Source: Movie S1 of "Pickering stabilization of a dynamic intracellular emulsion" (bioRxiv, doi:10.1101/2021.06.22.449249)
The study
The authors study P granules, condensates without a membrane in the C. elegans germline, using live imaging, purified proteins and theory. They ask what controls the behaviour of these condensates, looking at two of their proteins, PGL-3 and MEG-3.

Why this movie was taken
It is part of the single-molecule imaging of P granule proteins in vivo; this one is for PGL-3 (strain JH3913, PGL-3::Halo), and a companion movie shows MEG-3. The same Halo-tagged protein carries two dyes. Heavy labelling with JF549 (magenta) shows the P granule; sparse labelling with JF646 (green) shows single PGL-3 molecules. Left panel: magenta and green merged. Right panel: green only. Images are single planes taken every 150 ms, total stated as 13.45 s, played at 6.67 frames per second (about real time). The file repeats frames, and the last two digits of the printed clock appear to be video frames (60 per second), not hundredths of a second. Scale bar 1 µm. The exact stage filmed is not stated in the text available.

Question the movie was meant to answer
How do individual PGL-3 molecules behave in a P granule over time, and for how long can each be followed?

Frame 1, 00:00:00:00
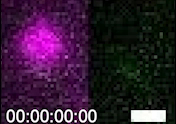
A P granule is a condensate of RNA and protein without a membrane, sitting in germline cytoplasm. PGL-3 forms its liquid-like core. In other work on *C. elegans* embryos, MEG-3 forms small, gel-like, non-dynamic clusters on the surface of that larger, dynamic core [PMC7007223], and PGL-3 exchanges with a dilute pool in the cytoplasm. A granule can therefore keep its size and shape while its molecules move within it, leave and are replaced. Bulk fluorescence averages over that traffic, so here dense JF549 labelling of PGL-3::Halo marks the granule and sparse JF646 labelling reports individual molecules of the same protein. How long a molecule can be followed will depend on its mobility, its escape from the granule or focal plane, and dye bleaching or blinking.

At the start, PGL-3 is concentrated in one roughly round granule about 1.1 µm across, well above the weaker signal in the surrounding cytoplasm, as expected for a dense phase coexisting with a dilute one. The sparse label shows no distinct molecule inside it, only a very faint haze about 0.25 µm outside its margin, barely above noise. That could be a fast-moving or out-of-focus molecule, or merely background. The granule is full of PGL-3, but almost none of it is visibly tagged with JF646 in this plane.

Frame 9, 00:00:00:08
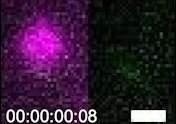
Nothing can be learned yet about PGL-3 movement, because the granule has almost certainly not been imaged again. Eight video frames at 60 per second is about 0.13 s, just short of the 150 ms between exposures, and even the pixel-level noise around the granule repeats. The unchanged PGL-3 granule and the faint JF646 haze at its edge are therefore one snapshot held on screen, not evidence that the condensate is static or that a tagged molecule is staying put.

The biology behind that gap matters for the next exposure. A PGL-3 molecule diffusing at, say, 0.1 µm²/s (an illustrative value, not one measured here) would typically move about 0.2 µm in the plane in 150 ms, a sizeable fraction of this roughly 1 µm granule. A molecule that mobile would shift visibly between exposures and blur within a long one, whereas a molecule held by its neighbours would reappear in nearly the same place.

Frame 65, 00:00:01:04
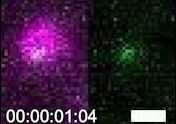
A tagged PGL-3 molecule now appears and wanders in and along one side of the granule, while the condensate itself barely moves. The JF646 spot comes up at the granule's border by 0.17 s, steps about 0.46 µm inward to within 0.2 µm of the granule's middle, goes back out to the far side of the lower rim, then turns back and ends just inside the dense phase. Its six moves, 150 ms apart, range from 0.1 to 0.46 µm and reverse direction, which suggests diffusion rather than directed transport or firm anchoring. They correspond roughly to 0.1 µm²/s, and the last three are the shortest, under 0.2 µm each.

PGL-3 probably moves by breaking and remaking weak contacts with neighbours, so the granule holds its form while its molecules rearrange. Seeing only one spot at a time fits a single molecule, although replacement by another between exposures cannot be excluded. Its appearance could mean arrival from the cytoplasm, entry into the focal plane or the dye switching on; likewise, apparent rim positions could lie above or below the core.

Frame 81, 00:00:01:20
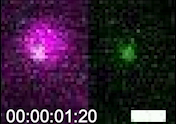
The tagged PGL-3 molecule has paused, or has happened to take a very short step. In the one new exposure of this interval, the JF646 spot reappears just inside the granule's rim, displaced by only about 0.05 µm. Its last three moves were already only 0.1-0.2 µm, after earlier ones of up to 0.46 µm, so it may have been slowing for about half a second. It is also slightly rounder and brighter, as expected if the molecule moved less during the exposure, though a position nearer the focal plane would look similar.

Probably several of its weak contacts with its neighbours are holding at once, slowing it briefly without anchoring it. One short step cannot establish this: at the rough 0.1 µm²/s estimated earlier, free diffusion would give a step under 0.1 µm about one time in seven. Several more exposures at the same spot would favour trapping. The dense phase shifts its outline only slightly, within what noise could produce, so the granule still holds together as a whole.

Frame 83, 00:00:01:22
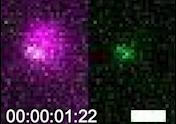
The tagged PGL-3 molecule is still in the granule and still nearly in place. In this new exposure, 150 ms after the last, the JF646 signal stays at the same part of the rim, with its centre less than 0.1 µm away. It looks grainier, with two uneven patches, but its overall width has hardly changed, about 0.4 µm. The patches could be slight motion while the camera was collecting light, a second tagged molecule alongside, or simply the noise of few photons.

Two short steps in a row modestly favour slowing over free diffusion at the rough 0.1 µm²/s, which would give such a pair only about once in 40 tries. The spot's shape cannot tell rigid anchoring from small jiggling. Probably PGL-3 keeps swapping weak contacts within a small neighbourhood. The dense phase around it keeps its overall form.

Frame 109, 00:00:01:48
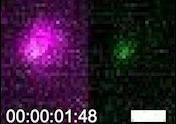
The tagged PGL-3 molecule is staying put in the granule, which strengthens the case for local confinement. In two further exposures its JF646 signal remains within about 0.1 µm of its last position. That makes roughly four short steps in a row, expected only about once in a thousand or more tries for free diffusion at 0.1 µm²/s. Either this molecule slowed down, or the earlier long jumps came from different molecules. The two patches merged into one compact spot, so a lasting second tagged molecule now looks less likely.

Probably PGL-3's several weak contacts with its neighbours rarely release all at once, so it jiggles in place for about half a second without being permanently fixed. In the latest exposure its signal is dimmer and more spread out, which could mean renewed motion, a shift in depth or fewer photons, but it has not left. The dense phase changes outline slightly around it, within what noise could produce.

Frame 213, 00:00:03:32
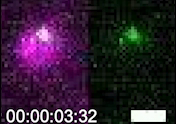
The tagged PGL-3 molecule shifts once by about 0.2 µm, stays confined for almost another second, then breaks free, moves along the granule's edge and appears to cross its middle. The earlier dim JF646 signal sharpens again, so that dimming was not departure, and for about 0.9 s its position varies by only about 0.1 µm; the two neighbouring resting places together hold it for about 1.5 s. It then creeps along the rim by 0.1-0.2 µm per 150 ms and dims. In the next exposure it lies, slightly drawn out, in the middle of the granule about 0.5 µm away, and in the one after that it is bright near an adjoining side.

The dense phase itself shifts slightly the opposite way, so the granule is not carrying the molecule. Probably PGL-3 alternates between neighbourhoods where several weak contacts hold it and freer periods when enough of them release together. The half-micrometre step in 150 ms would happen less than one time in a hundred at 0.1 µm²/s, so either the molecule was briefly much freer or a second molecule replaced it. If it is one molecule, it has been followed for about 3.4 s without escaping into the cytoplasm. In projection it passes through the middle, though this could be over or under the core.

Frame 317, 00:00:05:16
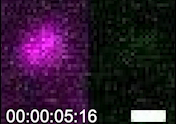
The tagged PGL-3 molecule moves on along the rim, turns inward and is then lost from view, while the granule it occupied persists. The JF646 spot first goes about 0.2 µm farther round the edge, then steps about 0.3 µm inward to within 0.2 µm of the granule's middle, so it is not restricted to one edge, though in a single plane it could still lie above or below the core. It then dims and gives way within 150 ms to a diffuse haze inside the granule, and no distinct spot returns for over 1 s. If it was one molecule throughout, it was followed for about 3.9 s.

The JF549-labelled dense phase stays bright in place, so neither dissolution nor the whole granule leaving focus explains the loss. The molecule could have escaped into the cytoplasm, moved out of focus within the granule, or lost its dye to bleaching or blinking. Its failure to return modestly favours bleaching or escape, but residence could have outlasted visibility. The granule looks slightly more elongated in the last two exposures, too few to establish deformation.

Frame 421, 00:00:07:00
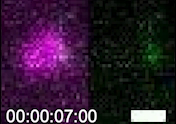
The granule again contains or holds at its edge a visible tagged PGL-3 molecule, so the earlier loss was not necessarily final. After about 1.7 s with no distinct spot, a JF646 spot appears on the rim near the latest faint haze. A bleached dye would not return, so my lean toward bleaching or escape is weakened: the first molecule may have blinked or moved out of focus. A second molecule arriving is at least as likely, because the new signal carries only about half the light of the first. The two sightings should not be joined into one residence time.

This molecule drifts roughly 0.1, then 0.2 µm along the same flank, dims and spreads back the other way, then reappears farther along. Its net shift relative to the granule is about 0.4 µm in 1.1 s, below the earlier mobile phase but within diffusive scatter; the granule itself drifts only slightly in that time. Probably it is exchanging contacts as it goes, not being carried. The dense phase is elongated in most of these exposures, so that shape may be real, though a tilt or focus change could mimic it.

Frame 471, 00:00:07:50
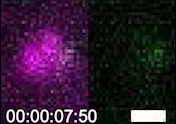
A tagged PGL-3 molecule appears to settle at the granule's flank, a second apparent dwell after the mobile phase just before. Over about 0.8 s its JF646 signal stays centred within roughly 0.15 µm, though free diffusion at 0.1 µm²/s would typically carry it over 0.5 µm. Probably it has re-entered a neighbourhood where several weak contacts hold it. MEG-3 or RNA at the surface could contribute, but neither is labelled. The signal is dimmer and broader than at the start, which fits local jiggling or a molecule slightly out of focus and makes its position less certain.

In one exposure a faint second patch appears on another side, about 0.9 µm away, while the first remains, with a weaker hint of it at the same place one exposure earlier. If real, it is more likely another tagged molecule than the same one, which makes joining separate sightings riskier. This sighting has lasted about 2 s, if one molecule throughout. The dense phase persists but broadens slightly and dims by roughly a tenth, as it would if it shifted in depth.

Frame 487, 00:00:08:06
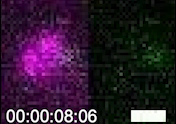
The tagged PGL-3 molecule is still held at the granule's flank, extending this apparent dwell to about 1 s. In the one new exposure its JF646 signal is centred within about 0.1 µm of its last position, but dimmer and more broken up. Free diffusion at 0.1 µm²/s would give a step this short about one time in seven, so this adds only modestly to the case for confinement.

The signal sits on the outer margin of the JF549-labelled dense phase rather than in its bright middle. A PGL-3 molecule loose in the cytoplasm would probably diffuse away or blur out within one exposure, so this one is probably still bound to the granule's edge. The fading could be motion, slight defocus or too few photons, and does not show departure. The faint second patch noted earlier is not evident here, so it remains unconfirmed. The dense phase looks somewhat two-lobed, but one noisy exposure cannot establish internal structure or splitting.

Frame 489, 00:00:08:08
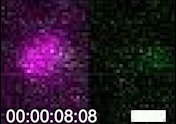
The tagged PGL-3 molecule is probably still at the granule's flank, but its light is now spread out instead of forming a spot. In the next exposure, 150 ms later, JF646 becomes a faint haze at least 0.7 µm wide, still centred within 0.1 µm of the last position. The total light from that part of the flank has hardly fallen and stays several times above what the flank shows when no molecule is visible. Bleaching or blinking would have removed that light, so the molecule more likely moved during the exposure as some contacts loosened, or drifted out of focus. The fading does not show escape, and the dwell has probably not ended.

The dense phase is more even again, and the two lobes are gone. At roughly 0.1 µm²/s, PGL-3 would need about half a second or more to even out lobes that far apart, so they were probably noise rather than internal structure or the start of splitting.

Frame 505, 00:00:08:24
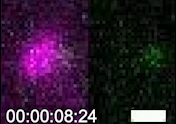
The tagged PGL-3 molecule has not left: in the one new exposure its JF646 signal gathers again at the same flank, within about 0.1 µm of the haze's centre and tightened from about 0.7 to 0.5 µm. The fading was therefore probably brief jiggling, a small depth change or too few photons, rather than contacts giving way. If this is one molecule, the dwell is now roughly 1.3 s, similar to the first, which favours confinement over free diffusion at 0.1 µm²/s. A second molecule replacing it at the same spot is possible but less likely.

The signal lies at or slightly beyond the JF549-bright core, perhaps 0.2 µm outside it. PGL-3 may be held in the granule's thinner periphery, possibly with RNA or MEG-3, though neither is labelled and a small offset between the dye channels would look the same. The dense phase looks narrower again, within its earlier fluctuations.

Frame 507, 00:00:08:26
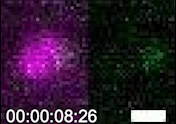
The tagged PGL-3 molecule remains held at the granule's flank, bringing this apparent dwell to about 1.4 s if it is one molecule. In the single new exposure its JF646 signal stays centred within about 0.1 µm, whereas free diffusion at 0.1 µm²/s would typically have carried it about 0.75 µm over the whole dwell. While held, it therefore probably moves at least several times more slowly than that, with its weak contacts rarely all releasing together. The signal is still faint and about 0.6 µm wide, so local jiggling or slight defocus remains likely.

The JF549-labelled dense phase looks rounder and broader in this exposure, and its margin now overlaps the inner side of the molecule's signal. That weakens my earlier suggestion that the molecule sits about 0.2 µm outside the core: it is probably at the rim itself, since the apparent gap varies with noise in the granule's outline.

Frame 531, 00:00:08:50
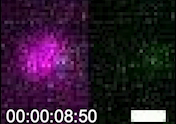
The tagged PGL-3 molecule is still held at the granule's rim, so this apparent dwell reaches about 1.7 s, longer than the first, if it is one molecule. In the first of two new exposures its JF646 signal tightens to roughly 0.4 µm, hardly displaced. In the second it dims and spreads to about 0.6-0.7 µm, its centre uncertain but within about 0.15 µm. Since a sharp spot came back in place, the earlier faintness did not mean its contacts had given way. The new dimming may likewise be jiggling, a depth change or few photons, so it does not show escape.

Counting its earlier mobile phase, this sighting has lasted almost 3 s, so far somewhat less than the first sighting's 3.9 s. Probably PGL-3 can stay with a granule for seconds while alternating between held and mobile states, but blinking and possible replacement make residence uncertain. The dense phase keeps its place and usual fluctuating outline beside it.

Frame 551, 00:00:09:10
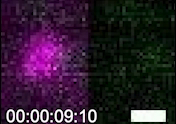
The tagged PGL-3 molecule is still detectable at the granule's flank, so this apparent dwell reaches about 2 s if it is one molecule. Across three new exposures, JF646 first stays within about 0.1 µm of its place, gathering into a patch of roughly 0.5 µm, then thins to a haze of about 0.7 µm whose centre is uncertain. At 0.1 µm²/s, free diffusion would typically have carried it about 0.9 µm over the whole dwell. PGL-3 is therefore probably caught in a local network of weak contacts that release and re-form one or a few at a time.

In the last exposure the JF549-labelled dense phase also looks dimmer and narrower, so a small focus change could explain both fadings without the molecule leaving. Bleaching, blinking or loosening contacts remain possible for the tagged molecule. The dimming in one exposure does not show that the granule is dissolving.

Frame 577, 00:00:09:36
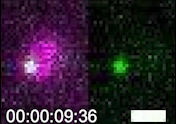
A second tagged PGL-3 molecule has probably come into view on the opposite side of the granule. In the first of two new exposures, JF646 forms a faint smear about 0.8 µm long across that side, while a haze remains at the flank where the previous molecule was held. In the second, a bright, compact spot sits near the rim about 1 µm from that flank. Free diffusion at 0.1 µm²/s would cover that in 0.3 s only about once in a few thousand tries, so the old molecule is unlikely to have crossed.

The smear then spot suggest that PGL-3 moved during one exposure and was held more firmly, or came into better focus, during the next. Arrival from the cytoplasm, movement from another depth or dye reactivation could explain its appearance. The old molecule has probably not left: the flank haze carries almost as much light as during its dwell, several times more than when no molecule is visible there, so it seems to be held still but out of focus. With two signals at once, I would no longer assume that successive spots are the same molecule, including across the earlier half-micrometre jump.

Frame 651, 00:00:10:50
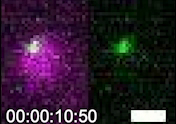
The newly visible PGL-3 molecule stays with the granule for about 1.2 s, first moving in modest steps, then crossing from one side to the other. Its JF646 signal shifts about 0.3 µm along the rim, remains within roughly 0.2 µm for about 0.6 s, then appears close to the middle of the granule, broadens, and is compact again toward the opposite rim. That last move covers about 0.6 µm in under 0.5 s, which free diffusion at 0.1 µm²/s would match or exceed about one time in seven.

Probably enough weak contacts released together to free it. The two intermediate sightings favour one molecule crossing, through the core or over its surface, and make the earlier half-micrometre jump more plausible as one molecule too. The dense phase shifts slightly the opposite way and looks broader and dimmer at the end, so it did not carry the molecule, though focus may have changed. The previous molecule's haze stays at its flank, nearly as strong as before, for most of this interval and is gone only in the last exposure. Two PGL-3 molecules of the same granule therefore behaved differently at the same time, one probably held for well over 3 s while the other crossed.

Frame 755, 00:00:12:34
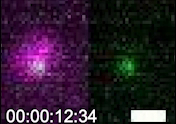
The tagged PGL-3 molecule works its way around the granule, first along the near rim to the next side, then, after a pause, down the flank and into the JF549-rich region near the opposite side. Its JF646 spot takes steps of 0.06-0.26 µm per 150 ms along the rim, then stays for about 0.6 s within roughly 0.15 µm, some 0.2-0.3 µm from the granule's middle. It next jumps about 0.4 µm down the flank, comes partly back, and goes on to the lower side, as expected if PGL-3's weak contacts hold for a while and then release together. All eleven steps together give about 0.07 µm²/s, close to my rough 0.1 µm²/s, with the pause lowering the average.

A single bright spot in every exposure favours one molecule, now followed for about 3 s, including the crossing. It changes neighbours without visibly leaving the granule. Its dimming at the end could be faster motion, a depth change, blinking or few photons. The dense phase persists and shifts only about 0.15 µm, opposite to the molecule's net movement, so it did not carry the molecule.

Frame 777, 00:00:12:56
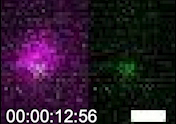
The tagged PGL-3 molecule jiggles at the granule's lower side without leaving, extending this sighting to about 3.4 s if it is one molecule. Over three new exposures, the JF646 signal first dims and spreads over about 0.6 µm, tightens again about 0.2 µm farther outward, then moves back roughly 0.1 µm, almost to where it started. The fading was therefore not departure, although the spot regains only about two thirds of its earlier brightness, as it would if it now lay slightly out of focus.

These steps correspond to roughly 0.03 µm²/s, about half its average over the stretch before, though position errors inflate such small values. The small net shift hints at local confinement, but slow diffusion would return this closely about one time in ten. Even near the outer margin the molecule comes back. Probably a few weak contacts with the dense phase still hold it there, whereas a molecule free in the cytoplasm would blur out within one exposure. The JF549-labelled granule persists in place within its usual fluctuations.

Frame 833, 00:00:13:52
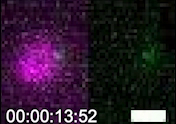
The tagged PGL-3 molecule breaks out of its slow phase and moves around the granule's outside, from the lower rim to the neighbouring flank, unless another molecule takes over on the way. Its JF646 signal first fades almost in place, reappears about 0.6 µm along the rim, then climbs the flank in uneven steps of roughly 0.1-0.4 µm and settles back slightly. These steps, 150 ms apart, give very roughly 0.2 µm²/s, so my 0.03 µm²/s described a slow spell, not this molecule's usual mobility.

For part of the trip it lies about 0.2 µm beyond the half-height edge of the JF549-bright core, yet it follows the granule's curve and ends near its margin. Probably it makes fewer, shorter-lived contacts in a thin periphery, or briefly detaches and rebinds. Escape into cytoplasm should have carried it off or blurred it. If it is one molecule, it has been followed for about 4.4 s and is still visible, so that is a minimum. However, the 0.6 µm jump brings it close to where the earlier flank molecule was held, and with similarly low brightness. That molecule coming back into focus is a real alternative, which would end this sighting at about 3.7 s. The granule persists and itself drifts about 0.15 µm the other way, so it does not carry the molecule.

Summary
A P granule keeps its form while PGL-3 molecules move within and around it, probably by breaking and remaking weak contacts. The JF549-labelled granule, about 1.1 µm across, persists throughout but drifts about 0.6 µm between the first and last frames, at roughly 0.1 µm/s when fastest over a few seconds, and ends about 15% dimmer. That drift is too slow to explain the molecules' larger steps.

A JF646-tagged molecule appears by 0:10, wanders, stays within two neighbouring small areas for about 1.5 s, creeps along the rim, appears in the middle of the granule at 3:20, and is lost just after 4 s. A dimmer spot appears at 5:52 and settles at a flank from about 7:04. It weakens by 9:10, but a haze stays at that flank until about 10:40. By 9:28 a different, brighter molecule is visible opposite. It crosses the granule by 10:50 and works back to the lower side; a dimmer spot then travels round the outside to the first flank by 13:52. PGL-3 thus appears to alternate between held and mobile states, although blinking, focus changes and replacement could produce some of this.

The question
Largely answered for this one granule. Individual PGL-3 molecules are mobile and change position within a few exposures, with pauses. Steps between exposures 150 ms apart range from under 0.1 to nearly 0.6 µm. Mobility is about 0.1 µm²/s in the freer stretches and about 0.01 µm²/s or less during the dwells (1:14-2:42; 7:04-9:10). The third molecule's displacements level off at about 0.6 µm after roughly 1 s, as expected if it is mobile but confined to the granule. In the companion movie, three tagged MEG-3 molecules keep nearly the same arrangement on their granule for the whole 13 s, shifting only about 0.1 µm relative to one another per second, even though that granule drifts by more than 1 µm. PGL-3 is clearly the more mobile protein.

The three sightings lasted about 3.9 s; 3.4 s as a spot, or nearly 5 s counting the haze; and at least 4.4 s (3.7 s if the last jump was a change of molecule). Each assumes one molecule throughout. These are visibility times, not residence times: spots fade and return, and the last is cut off by the movie's end. One granule allows no statistics.

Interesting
1. *Pauses and jumps.* Between 9:28 and 10:40 one molecule was probably held at a flank while another moved and crossed the same granule. PGL-3 may therefore alternate between bound and freer states, perhaps through contacts with MEG-3; in embryos most granule mRNA lies in the MEG-3 phase, not the PGL phase [PMC7007223]. Moderate confidence in pauses; low in their cause. Test by tracking many molecules relative to granule centres, fitting one- and two-state models, and comparing wild type with *meg-3 meg-4* mutants.

2. *Inside or at the rim.* The bright third molecule lies mostly inside the granule's half-height edge until about 13:04, typically 0.3 µm from the centre, about what even use of a sphere would give in projection. The flank molecule and the final spot lie at or about 0.1-0.2 µm beyond the edge and are dimmer. PGL-3 may linger in a thin periphery or detach briefly and rebind. Low confidence: channel offset or depth could mislead. Test with bead-registered, three-dimensional tracking and a labelled MEG-3 surface.

3. *Granule drift and dimming.* Cytoplasmic flow, tissue movement or stage drift could move it. The surrounding cytoplasm dims in the same proportion, which favours bleaching over loss of PGL-3, and a passing broadening near 7:30 suggests a focus change. Drift is fairly certain, its cause unknown. Test with neighbouring granules and fixed landmarks, z-stacks, and bleaching controls.

